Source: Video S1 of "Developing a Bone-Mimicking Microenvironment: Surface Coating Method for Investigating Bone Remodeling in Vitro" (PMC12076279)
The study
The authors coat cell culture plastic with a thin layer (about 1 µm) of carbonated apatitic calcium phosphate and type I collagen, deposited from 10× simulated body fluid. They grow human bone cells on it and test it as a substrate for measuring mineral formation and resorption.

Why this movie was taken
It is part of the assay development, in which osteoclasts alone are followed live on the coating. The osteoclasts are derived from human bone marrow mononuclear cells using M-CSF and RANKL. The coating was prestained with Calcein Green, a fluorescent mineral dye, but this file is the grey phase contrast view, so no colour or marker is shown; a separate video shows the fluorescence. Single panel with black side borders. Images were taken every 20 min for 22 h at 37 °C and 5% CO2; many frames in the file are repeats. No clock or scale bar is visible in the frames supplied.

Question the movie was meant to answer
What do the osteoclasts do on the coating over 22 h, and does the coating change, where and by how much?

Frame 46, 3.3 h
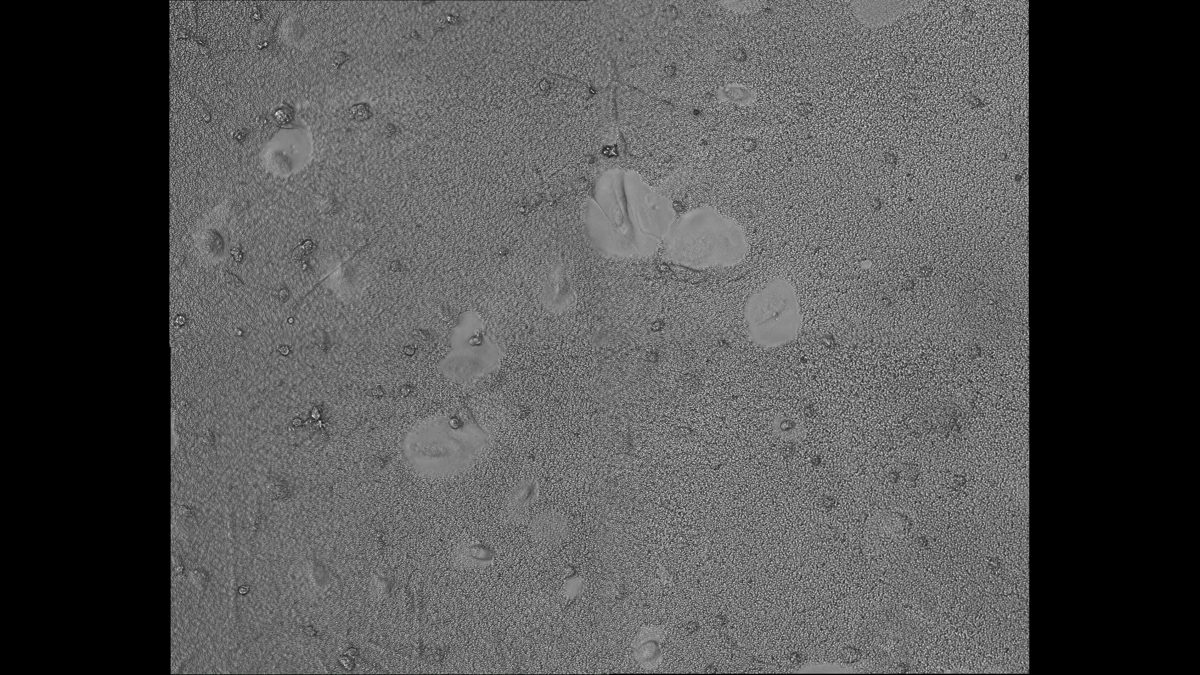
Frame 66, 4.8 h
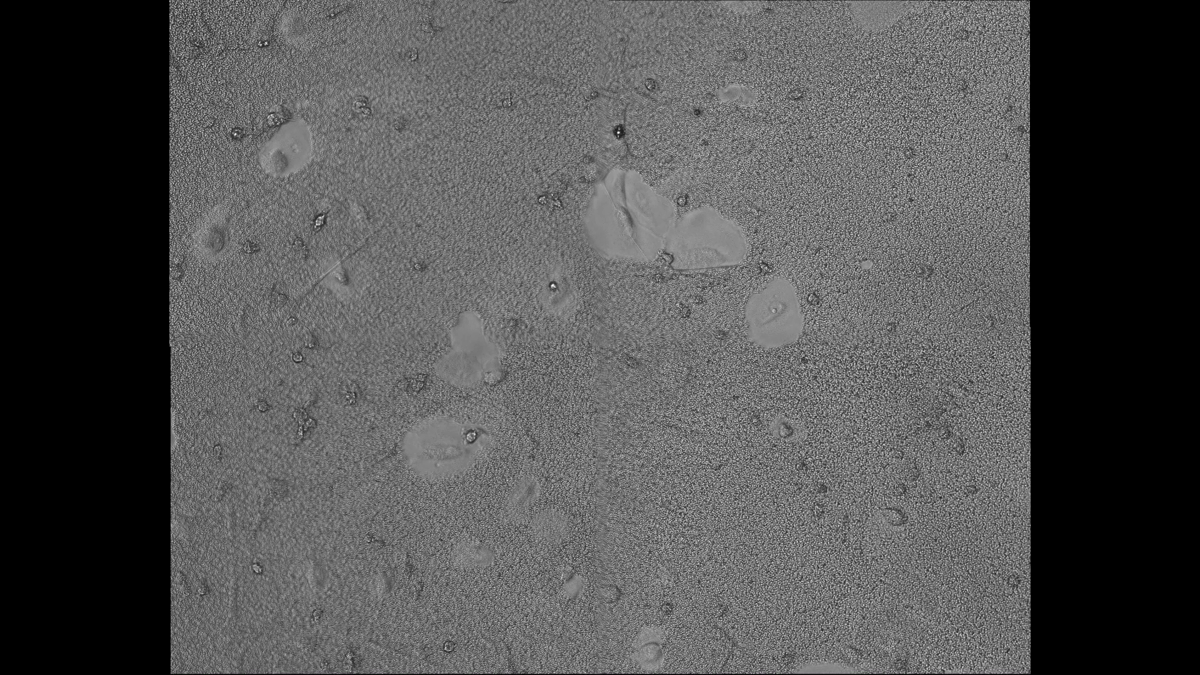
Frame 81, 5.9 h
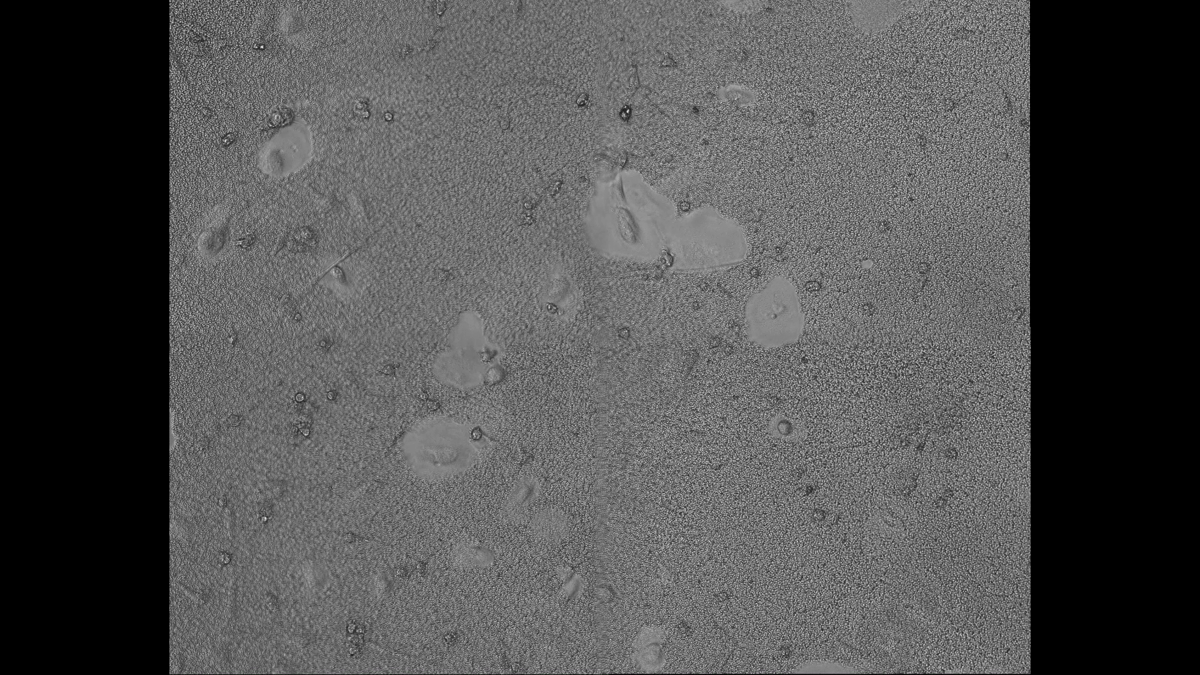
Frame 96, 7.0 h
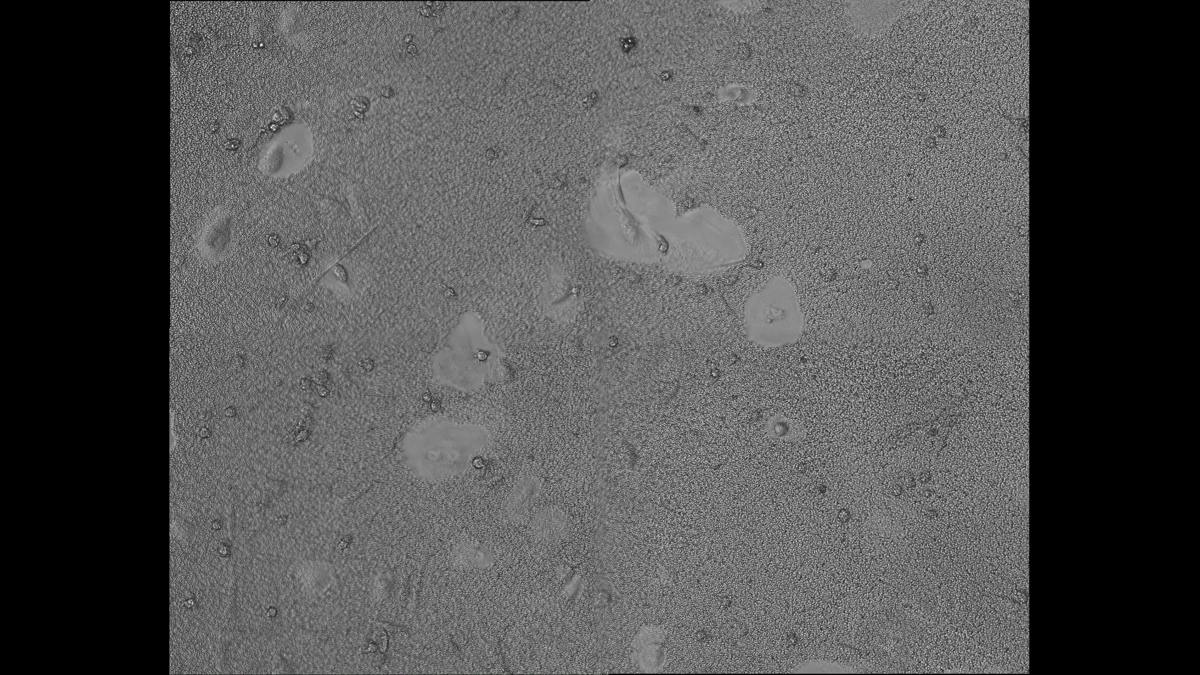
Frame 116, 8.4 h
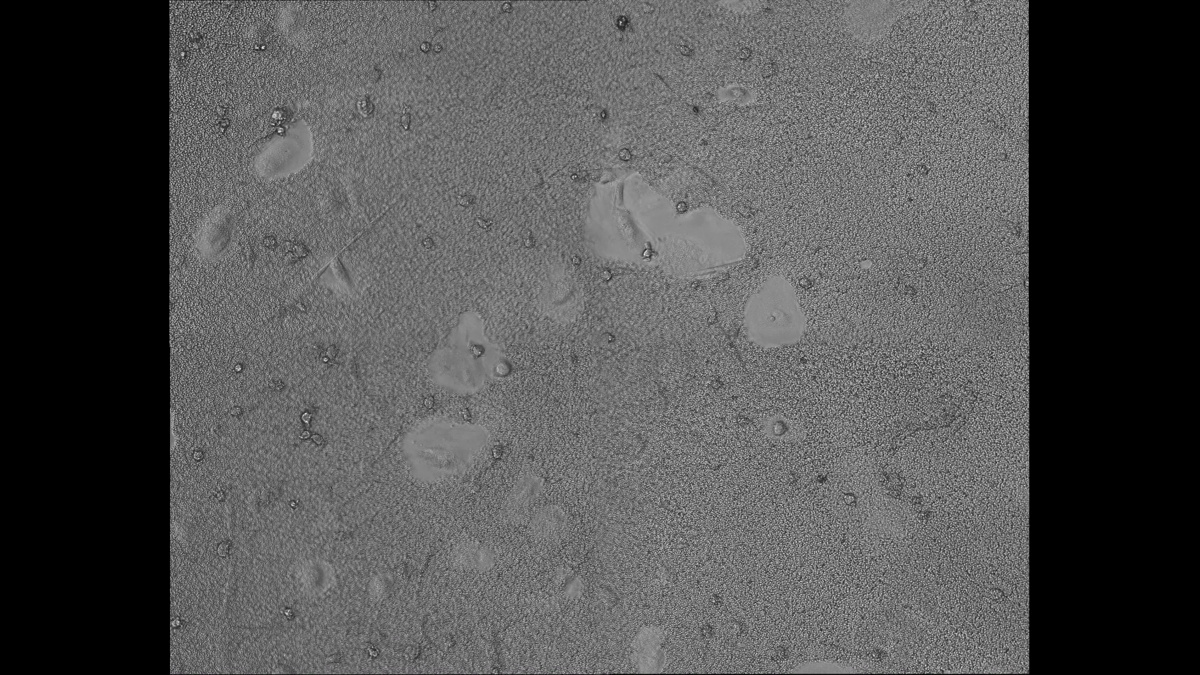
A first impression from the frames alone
Persistently flat osteoclasts clear more ground than cells that keep contracting. Seen: the shaded body in the narrow-necked patch flattens at about 3.1-3.7 h as its lower-left lobe appears. No comparable raised body returns there in the sampled frames, and smooth ground keeps growing. The lower-right resident stays flat throughout and, by the notes, clears fastest. The broad-patch cell repeatedly forms an oval body and gains less (20-30% dye-poor area in the notes). The oval's raised body is mostly absent from about 8 h onward, while its right edge creeps. Known: resorbing osteoclasts need a stable sealing zone, and non-resorbing or migrating cells reorganise it. Inference: duration of the flat state, rather than number of contractions, may predict cleared area. The joined pair is a partial counterexample, because its front advanced beside a domed body at 16.1 h. The sample is only about six cells.

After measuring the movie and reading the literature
Flat osteoclasts do not reliably clear more mineral
Some bone-eating cells on a dyed mineral coating cleared ground after flattening, but 4 of the 11 growing patches grew on average as fast or faster while their cell was humped up, so flatness was not a reliable guide to how much mineral was removed.

The first reader proposed that osteoclasts which stay flat remove more mineral than ones that keep rounding up. The cause, a stable sealing zone, cannot be tested: nothing marks actin or acid, and there is one field. The pattern itself can be tested, because the second file shows dye loss in the same field. It did not hold up as a rule.

Part of the observation is right. In the narrow-necked patch a raised body disappears at about 3-5 h and does not return; cleared area is almost still before and then climbs to +40%. The broad-patch cell does pile up and flatten repeatedly, and gains 21%.

The key comparison cell was misread. The lower-right osteoclast is raised for the first quarter of the movie. It then flattens and, from about image 21, dissolves a new pit beside the old one, whose depth hardly changes. After image 30 the area nearly stops growing although the cell stays flat. This is respreading and starting again, not steady clearing by a persistently flat cell.

I scored 12 patches. Eleven grew. In 7 of the 11 the mean rate was higher when flat, which favours the reader; in 4 it was higher when raised. The plainest exception is the small patch below the oval: its cell is a compact raised body almost throughout, yet the pit grows by 63%. The top-left patch grows equally with its dome beside the advancing edge. Flat fraction and gain are weakly, not significantly related (rho 0.30 for percent, 0.42 for absolute gain). Pooled within-cell shift tests gave p 0.04-0.20 in the first nine patches and 0.09-0.33 with the additions; without the lower-right zone 0.19-0.39. A modest effect remains possible. Many of the patches that favour it have just one transition, so time is confounded. Scoring was by eye and not blinded.

The best reading, an inference, is the recognised mixture of osteoclast behaviours: adjacent pits separated by respreading, and pits extended sideways while the rest of the cell changes shape. Time-lapse on bone has described both (PMC5482982). In vivo, more motile osteoclasts are the non-resorbing ones (PMC5775424). Phase relief does not show whether the resorption apparatus is engaged.

The source paper gives a whole-field start-to-end loss, n = 1, and I found no cell-shape scoring in the passages, Figures 5 and 8, or supplement. What is left as new is a per-cell comparison with a negative result.

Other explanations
1. Reader's hypothesis, flat duration sets cleared area. For: 7 of 11 growing patches faster when flat; the narrow-necked and lower-right sequences; rho positive at every threshold; pooled difference positive in every setting (lowest p 0.04). Against: 4 of 11 reversed; the almost always raised small patch gains 63%; the left patch does not grow in its flat images 24-37; lower-right is flat without expanding after image 30; no correlation is significant; the effect shrinks without lower-right. About 15% for a real but weak effect.
2. Shared time trend: flattening and clearing drift together over 22 h (oval, n3, narrow-necked: one transition each). Circular shifts deal with this only partly; likely contributes.
3. Cell size or number: initial area vs absolute gain rho 0.52-0.62, p 0.08-0.15 in 9 patches; the pair holds more than one cell. Nuclei cannot be counted, so untested.
4. Optics: phase relief is not height. An automated relief score matched my calls strongly for the oval (AUC 0.99), 0.81 for two patches, poorly for the broad patch and pair (0.61, 0.57); its rho with next gain was +0.15, +0.49, -0.32, -0.48, +0.32. The two negative values agree with the reader's idea, the three positive do not.
5. Dye artefact: the coating fades and contrast falls, but phase texture is lost at the same places. The left patch's -7% shows the size of measurement error.

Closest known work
PMC5482982 (opened at passages), nearest: time-lapse of osteoclasts on bone slices, images every 21 min, with resorption alternating with spreading/migration to give adjacent pits, and other cells resorbing continuously while moving; the rear spreads variably while the front advances at a constant rate. Same: adjacent new pit, lateral extension, cell outline uncoupled from front. Differs: bone, actin and collagen labels, no flat/raised score. What is left as new: only the per-cell flat/raised comparison on this coating, which came out negative.
PMC10978898 (opened at passages): resorption-migration-resorption making adjacent pits, stagnating osteoclasts, area speeds; fusion raised speed 30-50%. No contraction score.
PMC5775424 (opened at passages): in vivo static resorbing vs motile non-resorbing states, with a cell deformation index; closest to the reader's idea but measures outline change, not height.
PMC6154041 (review, opened at passages): motile resorbing, static resorbing, motile non-resorbing modes.
PMC7460581, PMC8042231: search abstracts only. Saltel 2004, cited in PMC5482982, could not be opened: an id tried from memory was not in the open collection.

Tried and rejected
Fixed intensity ratio: rejected because contrast fades. First half-contrast segmentation lost part of the oval below the tile seam, falsely giving 9%; replaced by row-normalised segmentation at three thresholds. Automated relief score: confounded by small cells crossing, kept as a check. Narrow-necked and broad ROIs include or clip faint neighbouring zones, so absolute areas are approximate. Patch n1 was cropped on its right side to exclude the pair. Two segmented patches (n2, n5; 15% and 8%) were not scored: n2's mask merges with a neighbour. Scoring was mine, by eye, not blinded: I knew the hypothesis and had seen the first area numbers. The last three patches were added at the check stage; they lower the support for the hypothesis but raise the absolute-gain rho from 0.10 to 0.42.

